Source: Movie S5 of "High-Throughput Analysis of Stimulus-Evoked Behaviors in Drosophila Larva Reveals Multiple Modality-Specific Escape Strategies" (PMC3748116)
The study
The authors build automated assays that expose many Drosophila larvae to noxious heat, vibration, air current or optogenetic light, measure their behaviour, and test what particular classes of sensory neurons do in it.

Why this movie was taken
It is the physiological part of the work on vibration. A dissected, pinned third-instar foraging larva is filmed by wide-field fluorescence (40x water objective with 2x extender, EMCCD camera) while a speaker mounted on the stage plays a tone (1000 Hz; 2 V in the matching figure). The calcium indicator GCaMP3 (greyscale here, brighter when calcium rises) is in the lateral chordotonal neurons, lch1-5, of one abdominal hemisegment (A4); the driver line is not stated. The paper labels a cell body cluster and dendrites in the matching figure, and measures the dendrites. Glutamate in the bath reduces muscle movement. Single panel; a white circle at top right marks stimulus onset and duration. 300 frames; stated camera rate 30 frames per second; no clock or scale bar seen in the first and last frames; orientation not stated.

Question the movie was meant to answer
Does the GCaMP3 signal in these neurons change when the vibration is applied, and if so where and when?

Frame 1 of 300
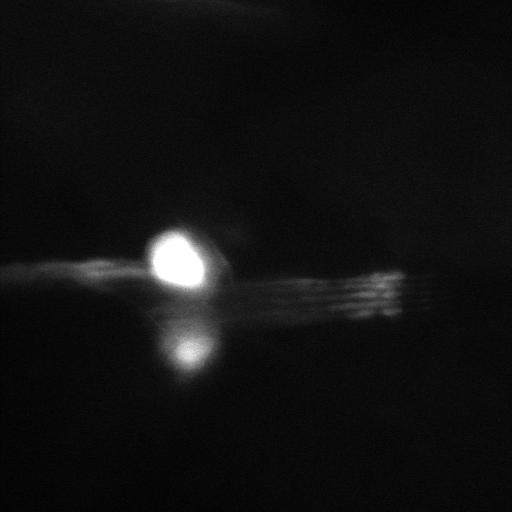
The lateral chordotonal organ is at rest, before the vibration: the stimulus marker is absent, so the GCaMP3 signal here is the baseline. Each of its five neurons sends one unbranched dendrite, tipped by a cilium, into a capsule formed by a scolopale cell. Cap and ligament cells, unlabelled here, suspend the unit under tension from the body wall. In work on chordotonal organs generally, stretch or vibration strains the cilium and opens mechanosensitive channels (NompC, Nanchung and Inactive are implicated), and the resulting depolarisation drives spikes along the axon to the nerve cord. The tone tests whether calcium rises here, and in which compartment.

The parallel dendrites run from the cell body cluster and brighten together in a distal band, probably the swollen ends of the inner segments. The faint threads beyond are probably the cilia. The process leaving the opposite side is probably the axon bundle. Five separate somata cannot be resolved; one bright body is saturated, so it could hide a further rise, and the other is blurred. The dendrites have room to brighten. Their resting glow does not by itself show activity, since indicator amount, thickness and focus also set it.

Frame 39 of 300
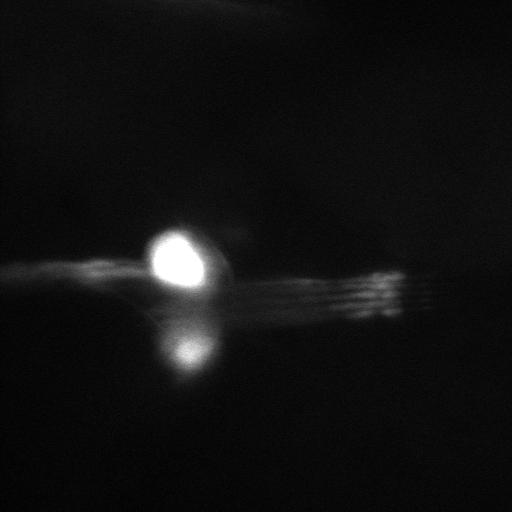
The chordotonal neurons stay at baseline, still without the tone. Over about 1.3 s (38 frames at the stated rate), GCaMP3 in the dendrites, their bright distal band and the axon bundle shows no change beyond frame-to-frame flicker, so there is no sign of a large spontaneous calcium transient in these compartments. This does not mean the neurons are silent: larval chordotonal neurons are known to fire at rest, and GCaMP3 is slow enough to blend regular spikes into a steady glow.

The organ also holds its position and length, so muscle contraction is not visibly stretching it, consistent with the glutamate block. A later rise timed to the tone would therefore be easier to credit to vibration, though focus shifts would still need checking. A faint fibre links the blurred soma toward the axon bundle, probably its axon, which supports it belonging to the same group.

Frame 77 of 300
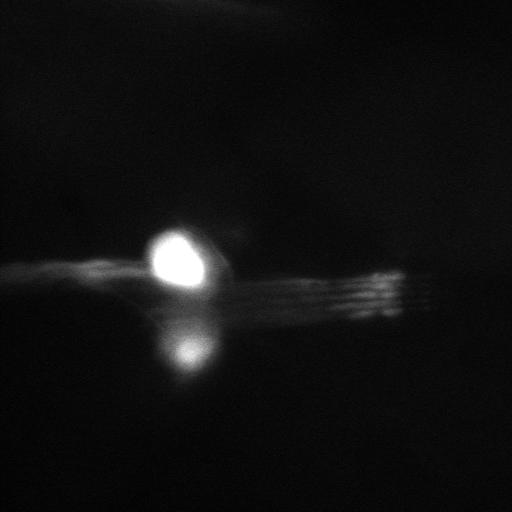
The chordotonal neurons are still at rest, with no tone yet: about 2.5 s into the recording at the stated rate, GCaMP3 in the dendrites, their distal band, the axon bundle and the unsaturated soma has not changed beyond flicker. The saturated soma still cannot be judged.

The steady glow suggests that calcium entry, probably from ongoing resting spikes, and its removal by pumps and exchangers are in balance, at least as averaged by this slow indicator. Nor is there an obvious downward drift from bleaching, or an upward one that could pass for a response. The dendrites and faint distal threads also keep their length and alignment, so the organ is not being visibly stretched or slackened. This longer baseline strengthens the earlier reading: a clear, sustained rise that begins with the tone would stand out from the cells' resting behaviour.

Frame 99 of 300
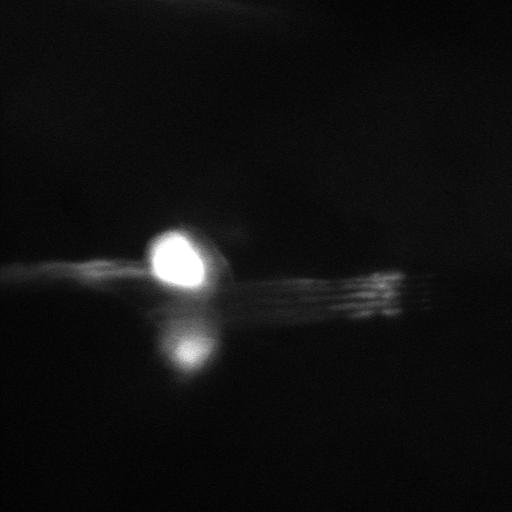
The chordotonal neurons remain at rest, still without the tone. Over another 0.7 s or so, to about 3.3 s at the stated rate, GCaMP3 in the dendrites, their distal band, the axon bundle and the unsaturated soma stays within flicker, and the organ keeps its position and length. The saturated soma remains uninformative.

GCaMP3 rises faster than it falls: in heart cells its rise took tens of milliseconds, and its fall a few tenths of a second (PMC4630588). This baseline therefore spans many of its response times. A large burst of calcium entry should have left a visible glow, while single spikes or small changes in firing rate could still pass unseen. The steadiness fits a constant resting calcium level, with entry through any tonic firing matched by removal. It also means there is no ramp under way that could later be mistaken for a response to vibration.

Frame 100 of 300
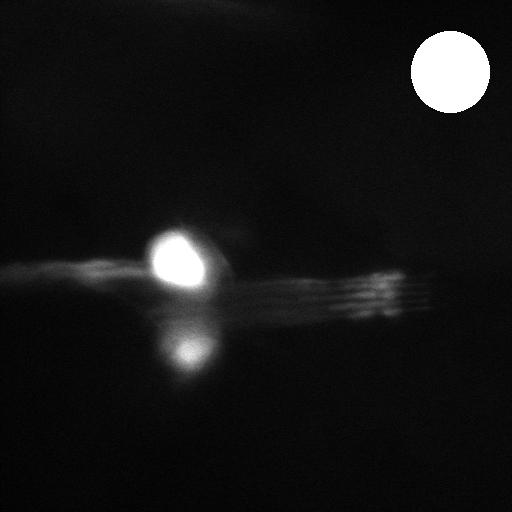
The tone starts here, about 3.3 s in, and the cilia of the chordotonal neurons are the first compartment to take up calcium. The marker appears between these two frames, and the stretches joining the dendritic band to the dots brighten by about half, in four parallel threads. The axon bundle gains only about 3%, and the band and unsaturated soma do not clearly change. These stretches are probably the proximal ciliary segments. In chordotonal cilia generally that zone holds Nanchung and Inactive, and NompC lies further out (PMC9349282).

The speed is plausible. One frame (about 33 ms) holds roughly 33 cycles at 1000 Hz, transduction channels open within about a millisecond, and in so thin a process little calcium is needed to raise the concentration. The threads now read as continuous lines because light has been added between the band and the dots, which smearing of the same light along the organ explains poorly. The somata move only minutely, so a large jolt is not seen, but one frame cannot exclude a small focus change.

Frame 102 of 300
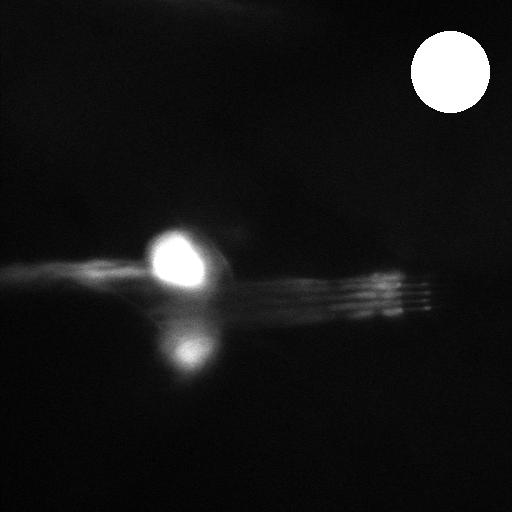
The vibration is now driving calcium up along the cilia and in the axons, about 67 ms into the tone. GCaMP3 in the proximal ciliary threads has already come close to levelling off at nearly three times baseline, and four dots along them have risen to well over three times. The axon bundle, at the other end of the cells, is up by roughly 40%. In the dendrites the gain is strongest at the distal rim of the band, next to the cilia, while the shafts gain about 10-15% and the unsaturated soma only about 1%.

The axons follow the cilia within about a frame, far too fast for calcium to have diffused the length of the cell. Spikes reaching the axons and opening voltage-gated calcium channels are the likely link. In other recordings these afferents fired about 75 times a second during 900 Hz vibration (PMC5548486). The bright rim fits calcium entering at the ciliary base or spreading from it into the inner segment.

Focus is a poor explanation: cilia, axons and shafts all gain light together while the organ stays almost in place.

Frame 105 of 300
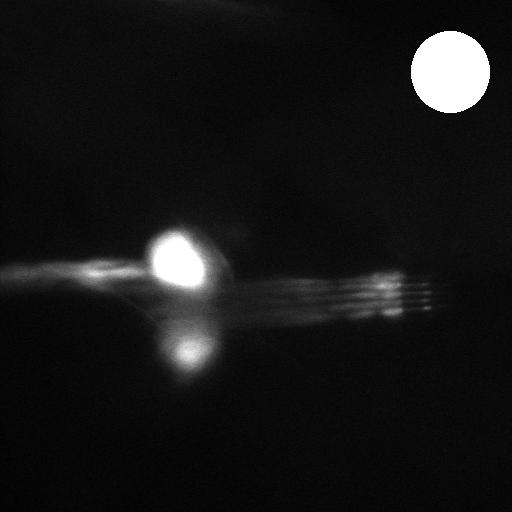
The chordotonal cells are now separating into fast and slow compartments, about 170 ms into the tone. The proximal cilia have reached a level and hold it, while calcium in the axons climbs steadily: the bundle goes from roughly 40% to almost 90% above baseline over these three frames, with the unsaturated soma up only 1-2%. A large membrane for little volume would let spike-driven calcium entry show sooner in axons than in a soma.

The threads beyond the dots light up after the dots themselves. The dots are therefore not ciliary tips and are probably the ciliary dilations, which separate the proximal zone from the NompC-bearing distal zone (PMC9349282). The order suggests calcium spreading outward along the cilium, although these distal segments are so faint that their timing is less certain.

The dendrites brighten from two sides: the rim of the band beside the cilia, and the shafts nearer the somata. The band between them lags. Spikes could supply the shafts while the cilium supplies the rim.

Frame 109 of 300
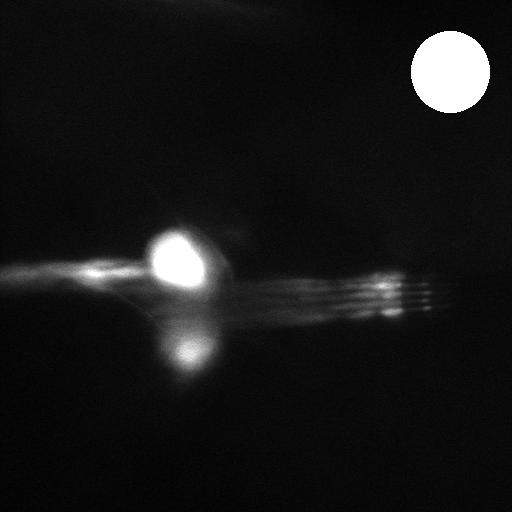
The chordotonal axons keep filling with calcium, about 0.3 s into the tone. GCaMP3 in the bundle climbs from nearly 90% to about 130% above baseline over these four frames, including the stretch leading away from the cell bodies. Vibration-driven spikes are probably still opening voltage-gated calcium channels faster than pumps and exchangers clear the calcium.

The dendrites rise too, though more slowly. The distal band as a whole goes from about 27% to 42% above baseline, led by its rim next to the cilia, and the shafts nearer the band from about 30% to 47%. The stretch of band between these two regions is only beginning to brighten. This fits calcium spreading into it from both ends, or a stronger buffer there.

The proximal cilia and dots have meanwhile stopped rising and hold their level. Entry and removal in so small a volume could come into balance quickly; GCaMP3 nearing its own ceiling would look the same. The thin axon beside the unsaturated soma has roughly doubled its signal, which supports its being part of a responding cell.

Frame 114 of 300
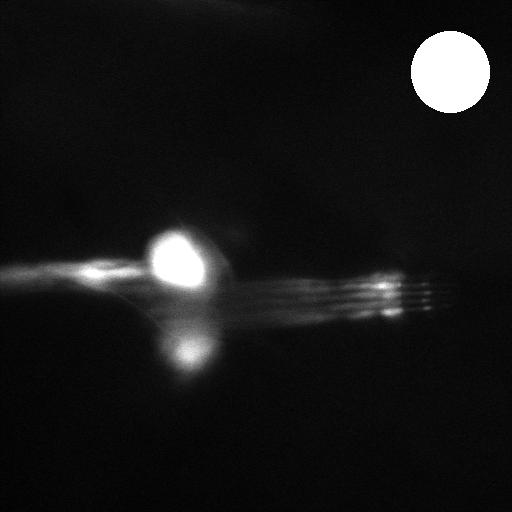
The chordotonal neurons are still accumulating calcium in axons and dendrites, now about 0.5 s into the tone. GCaMP3 in the axon bundle goes from about 130% to 170% above baseline, a smaller gain per frame than before. The dendritic band reaches about 60% above baseline, and the shafts rise by about a third near the somata and over 60% further out. The unsaturated soma is up only about 3%, as expected if its large volume dilutes calcium, or if most of its blurred glow comes from outside the responding cytoplasm.

The cilia do not join this further rise: the proximal threads and dots hold the level they reached within about a tenth of a second of onset. The compartment nearest the transduction channels is thus the first to settle, while the inner segments and axons keep integrating. Their slow climb fits continuing spikes and continuing entry at the ciliary base, with removal not yet in balance. The organ stays in place, so focus cannot easily explain one compartment holding steady as its neighbours brighten.

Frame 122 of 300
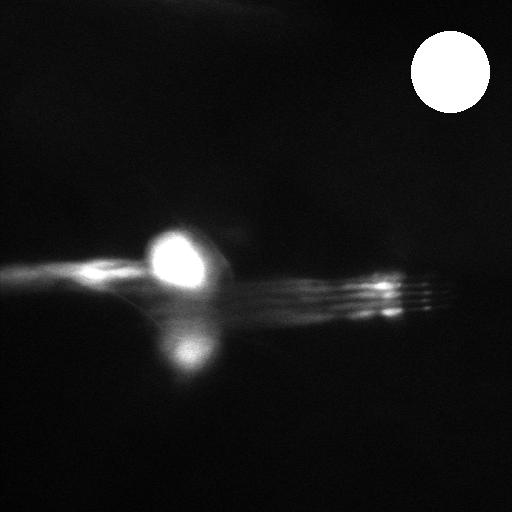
The chordotonal axons are nearing a plateau of raised calcium while the dendrites go on filling, about 0.7 s into the tone. GCaMP3 in the axon bundle edges from about 170% to nearly 200% above baseline, with the far, unsaturated stretch slowing as much as the part that now touches the camera's ceiling. Pumps and exchangers catching up with spike-driven entry, adapting spike rates or GCaMP3 reaching its own limit would look alike.

In the dendrites the band rises from about 60% to over 80% above baseline. The swellings on the soma side of the band, which had lagged, now gain fastest. The bright region thus extends back along the inner segments from the ciliary base, while the shafts brighten from the other side.

Four dendrites take part strongly. The fifth, at one edge of the fan, gains less than 20% and its cilium brightens little, and some of that may be spill from its neighbour. It may be weakly loaded, damaged, or already near its calcium ceiling. The dots of the other four ease slightly from their peak, perhaps through mild adaptation.

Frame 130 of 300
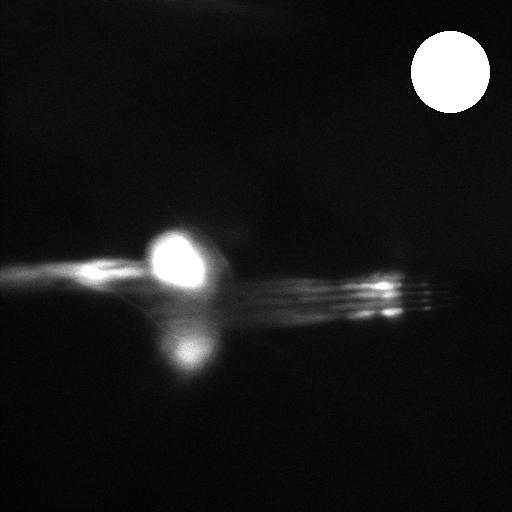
The chordotonal axons hold a plateau of raised calcium, about 1 s into the tone, while the dendrites are still filling. GCaMP3 in the bundle stands at roughly three times baseline and gains only a few per cent over these 0.27 s. Had the cells fired only a burst at onset, the axonal signal should by now have begun to fall. The vibration therefore probably still drives spikes, with entry and removal nearly balanced, though an indicator near its limit could also flatten the trace. In other recordings, 900 Hz vibration evoked a receptor current with a sustained part as well as an onset peak (PMC5548486).

The dendritic band passes twice its baseline, and the shafts continue up as well, so calcium in the inner segments has not reached balance. Their swellings may remove calcium more slowly or bind more of it. The proximal cilia keep their early level, which suggests that the input itself is steady and that the slow climb belongs to the inner segments. The organ stays in place, so no muscle pull is visibly sustaining the signal.

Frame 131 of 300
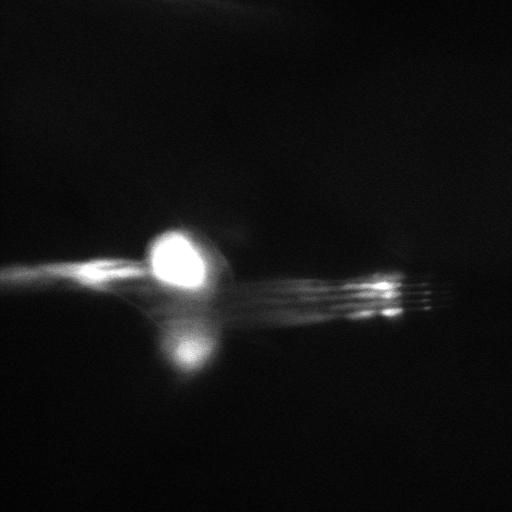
The stimulus marker disappears here, about 1 s after it came on, yet no compartment of the chordotonal neurons responds to its going. GCaMP3 in the cilia and axon bundle stays at its stimulated level, and the dendritic band still edges up by about 2% of baseline, as it had been doing. Channel opening and extra spiking could end within milliseconds of the shaking, but calcium must then be pumped out and released by GCaMP3, so persistence for one frame is expected.

There is a contrast with onset, however. When the tone began, the proximal cilia changed at once and the somata shifted minutely; neither happens now. GCaMP3 falls more slowly than it rises, so this is only weak evidence, but it leaves open whether the shaking really stopped with the marker.

The axonal signal also does not drop with the marker. If a brighter position held by the vibration had produced it, and the vibration had stopped here, it should have dropped almost at once.

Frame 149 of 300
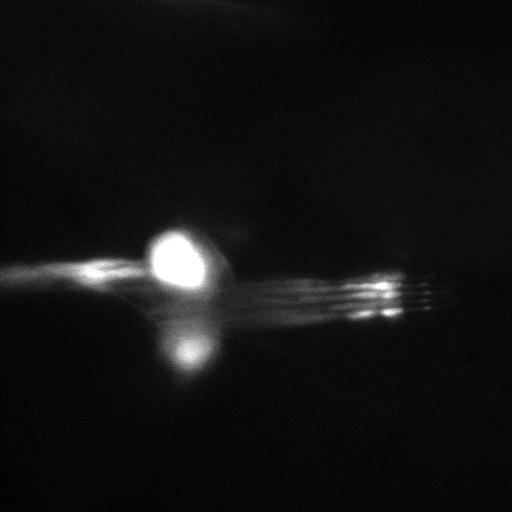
The chordotonal neurons have just begun to recover, about 0.6 s after the marker vanished, but the fall did not start with the marker. For about 0.33 s after it the axon bundle stayed on its plateau, the proximal cilia held their level and the dendritic band kept rising, to nearly 120% above baseline. Then, around frame 141, the proximal cilia turned down, and the axons followed within one or two frames. By now the bundle has dropped from about 205% to 170% above baseline, and the proximal cilia have lost about a quarter of their gain.

The somata made a minute, abrupt shift at that same moment, comparable to the one at onset. The vibration therefore probably continued until then, giving a stimulus of about 1.4 s at the stated frame rate, with the marker misplaced or the time base off. Prolonged firing after the tone could also delay the fall, but would not explain the shift.

The cilia lead on the way down as they did on the way up, as expected if transduction there drives the spikes. The dendritic band has hardly begun to fall, and the shafts nearest the somata remain at their peak.

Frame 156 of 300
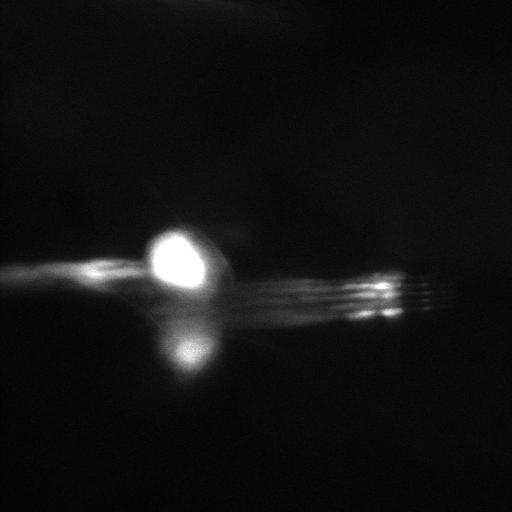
The chordotonal axons are clearing calcium quickly, about 0.8 s after the marker went and 0.5 s after the signal itself turned down. GCaMP3 in the bundle drops from about 170% to 130% above baseline over these 0.23 s, all along its length. With vibration-driven spikes gone or much reduced, pumps and exchangers now outpace calcium entry, and GCaMP3's own unbinding can account for part of the time taken.

The cilia fall alongside the axons: the dots lose about a fifth of their gain, and the proximal threads even more. This is what ending the input should do, since both had been held up by continued entry.

The dendrites are slower. The band goes only from about 111% to 99% above baseline, and the shafts nearest the somata barely move from their peak. The inner segments, which were the last to fill, are also the last to empty. The unsaturated soma slips by about 1%. Neighbouring compartments of the same organ change at different rates while it keeps its place, so a tilt or focus drift is a poor explanation.

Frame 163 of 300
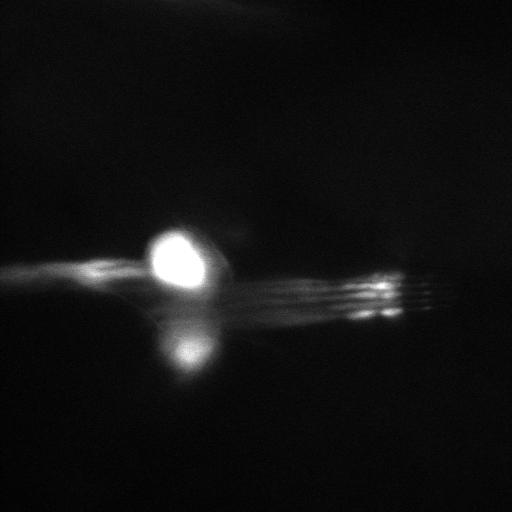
The chordotonal axons have now lost over half of the calcium signal they gained, about 1.1 s after the marker vanished. GCaMP3 in the bundle falls from about 130% to 94% above baseline over these 0.23 s, in the far stretch as well as where the strands converge. From the moment the signal turned down, the axons took roughly 0.65 s to lose half. Pumps and exchangers clearing calcium, slowed by GCaMP3's unbinding, would give such a smooth decline, with no sign of renewed spiking.

The cilia keep pace with the axons: the dots drop from about 180% to 125% above baseline. Because the dots fade in step with the distant axon bundle, a local focus change at the ciliary end is not needed to explain them.

The dendritic band, by contrast, still stands about 86% above baseline, having lost only about a quarter of its peak gain, and its brightest spots stay prominent. Slow extrusion, strong buffering or the thicker profile of the swellings could each hold calcium there. The unsaturated soma remains a few per cent above rest.

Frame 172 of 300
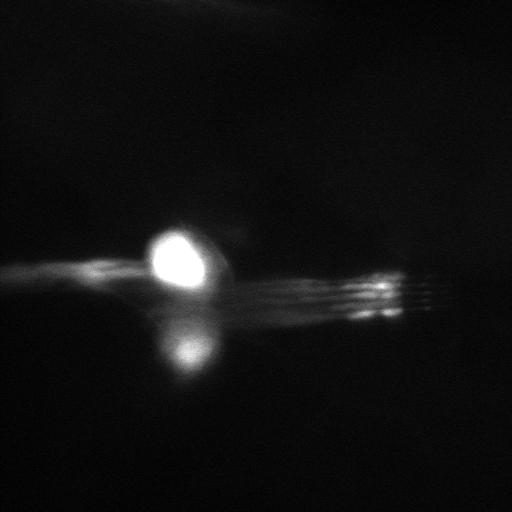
The chordotonal axons continue to shed calcium, about 1.4 s after the marker vanished, leaving the dendrites as the brighter reminder of the vibration. GCaMP3 in the bundle falls from about 94% to 59% above baseline over these 0.3 s, with no rebound. The thin axon beside the unsaturated soma fades in parallel, as expected for a cell in the same responding group.

The dendritic band, at about 70% above baseline, now exceeds the axon bundle in relative terms, the reverse of the order during the tone. The swellings on the soma side of the band, which filled last, hold most of it. Different clearance rates within the same cells explain this exchange better than focus does, since the dendrites and cilia, next to each other, also fall at different rates: the dots drop by about a third of what remained, the band by under a fifth.

The unsaturated soma eases to about 3% above rest, too small a change to give it a time course of its own.

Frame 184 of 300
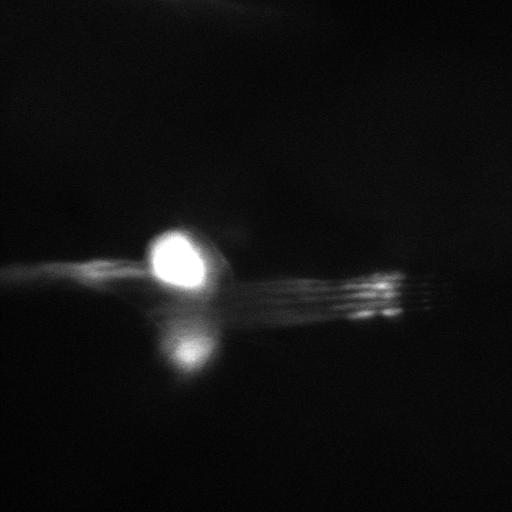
The chordotonal axons are entering the slow part of their recovery, about 1.8 s after the marker vanished. Over these 0.4 s GCaMP3 in the bundle falls from about 59% to 29% above baseline, losing less per frame than before but still roughly halving. A nearly constant fraction lost per unit time is what pumps and exchangers give when no new entry opposes them.

The dendritic band goes from about 70% to 51% above baseline, and its brightest spots fall too. The shafts behave like the band, from about 55% to 39% on the side nearer the cilia. So the whole dendrite clears slowly, and the swellings are the extreme case.

The ciliary dots drop from about 86% to 58% and soften as they approach the background. Their dimming follows the ordinary recovery of a thin compartment, so no separate focus change is needed to explain it. The unsaturated soma is within about 2% of rest.

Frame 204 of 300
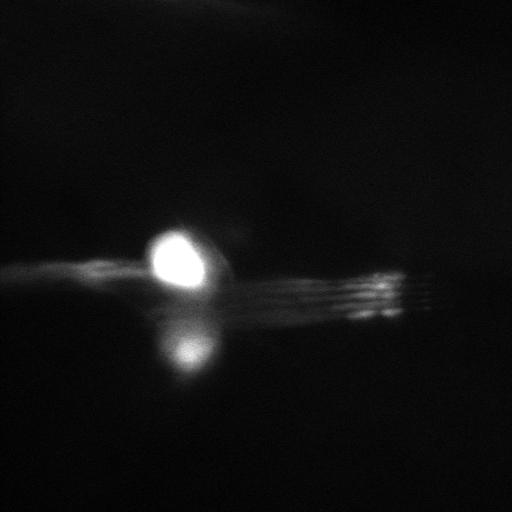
The chordotonal axons have almost recovered, about 2.4 s after the marker vanished, while the dendrites still carry a clear excess of calcium. Over these 0.67 s GCaMP3 in the bundle falls from about 29% to 8% above baseline. The dendritic band goes from about 51% to 30%, and the shafts also fall, from about 39% to 22% or 23% along their length.

From the moment the signal turned down, the band took about 1.3 s to lose half its gain, twice as long as the axons. The dendrites therefore probably extrude calcium more slowly, buffer it more strongly or have more volume for their membrane. GCaMP3's own unbinding should be shared by all compartments, so it cannot by itself explain the difference. The lowest strand's swellings hold most.

The ciliary dots have faded to about 20% above baseline. The unsaturated soma is back within about 1% of rest. No compartment shows a rebound, so nothing suggests renewed strong firing after the vibration.

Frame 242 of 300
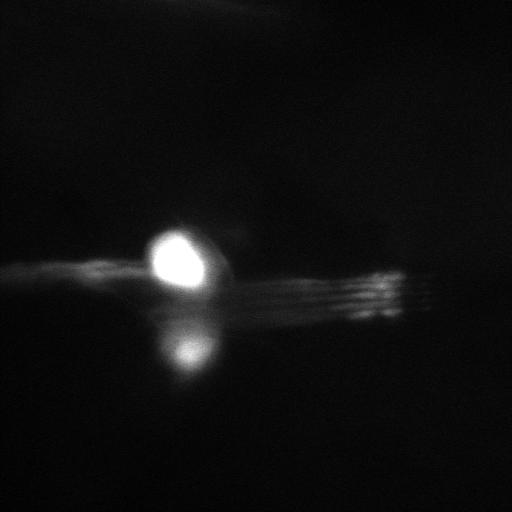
The chordotonal dendrites are the only part of the cells still clearly shedding calcium, about 3.7 s after the marker vanished. Over these 1.3 s GCaMP3 in the distal band falls from about 30% to 10% above baseline. The shafts fall with it, to about 6-8%, and the swellings of the lowest strand remain highest, about 20-30% above rest. The fall is smooth and without rebound, as expected if slow removal is emptying the last of the excess.

The axon bundle has returned to baseline and slightly past it, to about 3% below. That small deficit could be slow bleaching, which the 1-2% downward drift before the tone would allow, or a brief dip in firing after prolonged stimulation. The unsaturated soma is also about 1% below its starting level, which fits bleaching.

The ciliary dots are now within noise of their resting level. The order of recovery is therefore cilia and axons first, dendrites last, with the swollen part of the inner segment slowest.

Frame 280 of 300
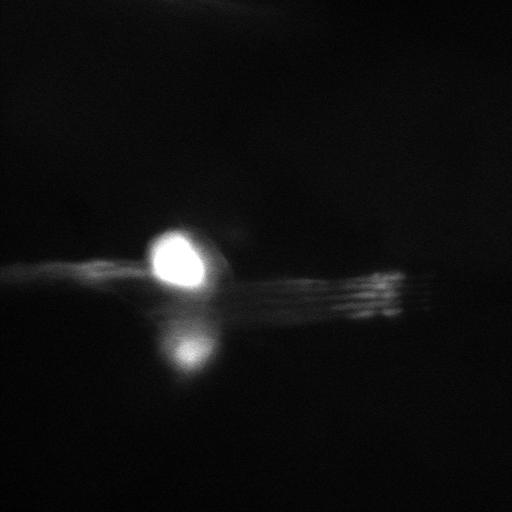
The chordotonal neurons have nearly settled back to rest, about 5 s after the marker vanished. Over these 1.3 s GCaMP3 in the dendritic band falls from about 10% to 2% above baseline, and the shafts return to within about 2%. Only the swellings of the lowest strand stay detectably raised, by roughly 10%. The shrinking steps are what pumps and exchangers would give as calcium nears the level set by tonic firing, since there is less excess left to remove.

The axon bundle stands about 5% below its starting level and the unsaturated soma about 2% below, both drifting slowly with no rebound. Slow bleaching under continued illumination explains this simply. If bleaching has lowered the dendrites equally, their true calcium may still be slightly above rest. The cilia show nothing beyond noise, so there is no sign of renewed transduction.

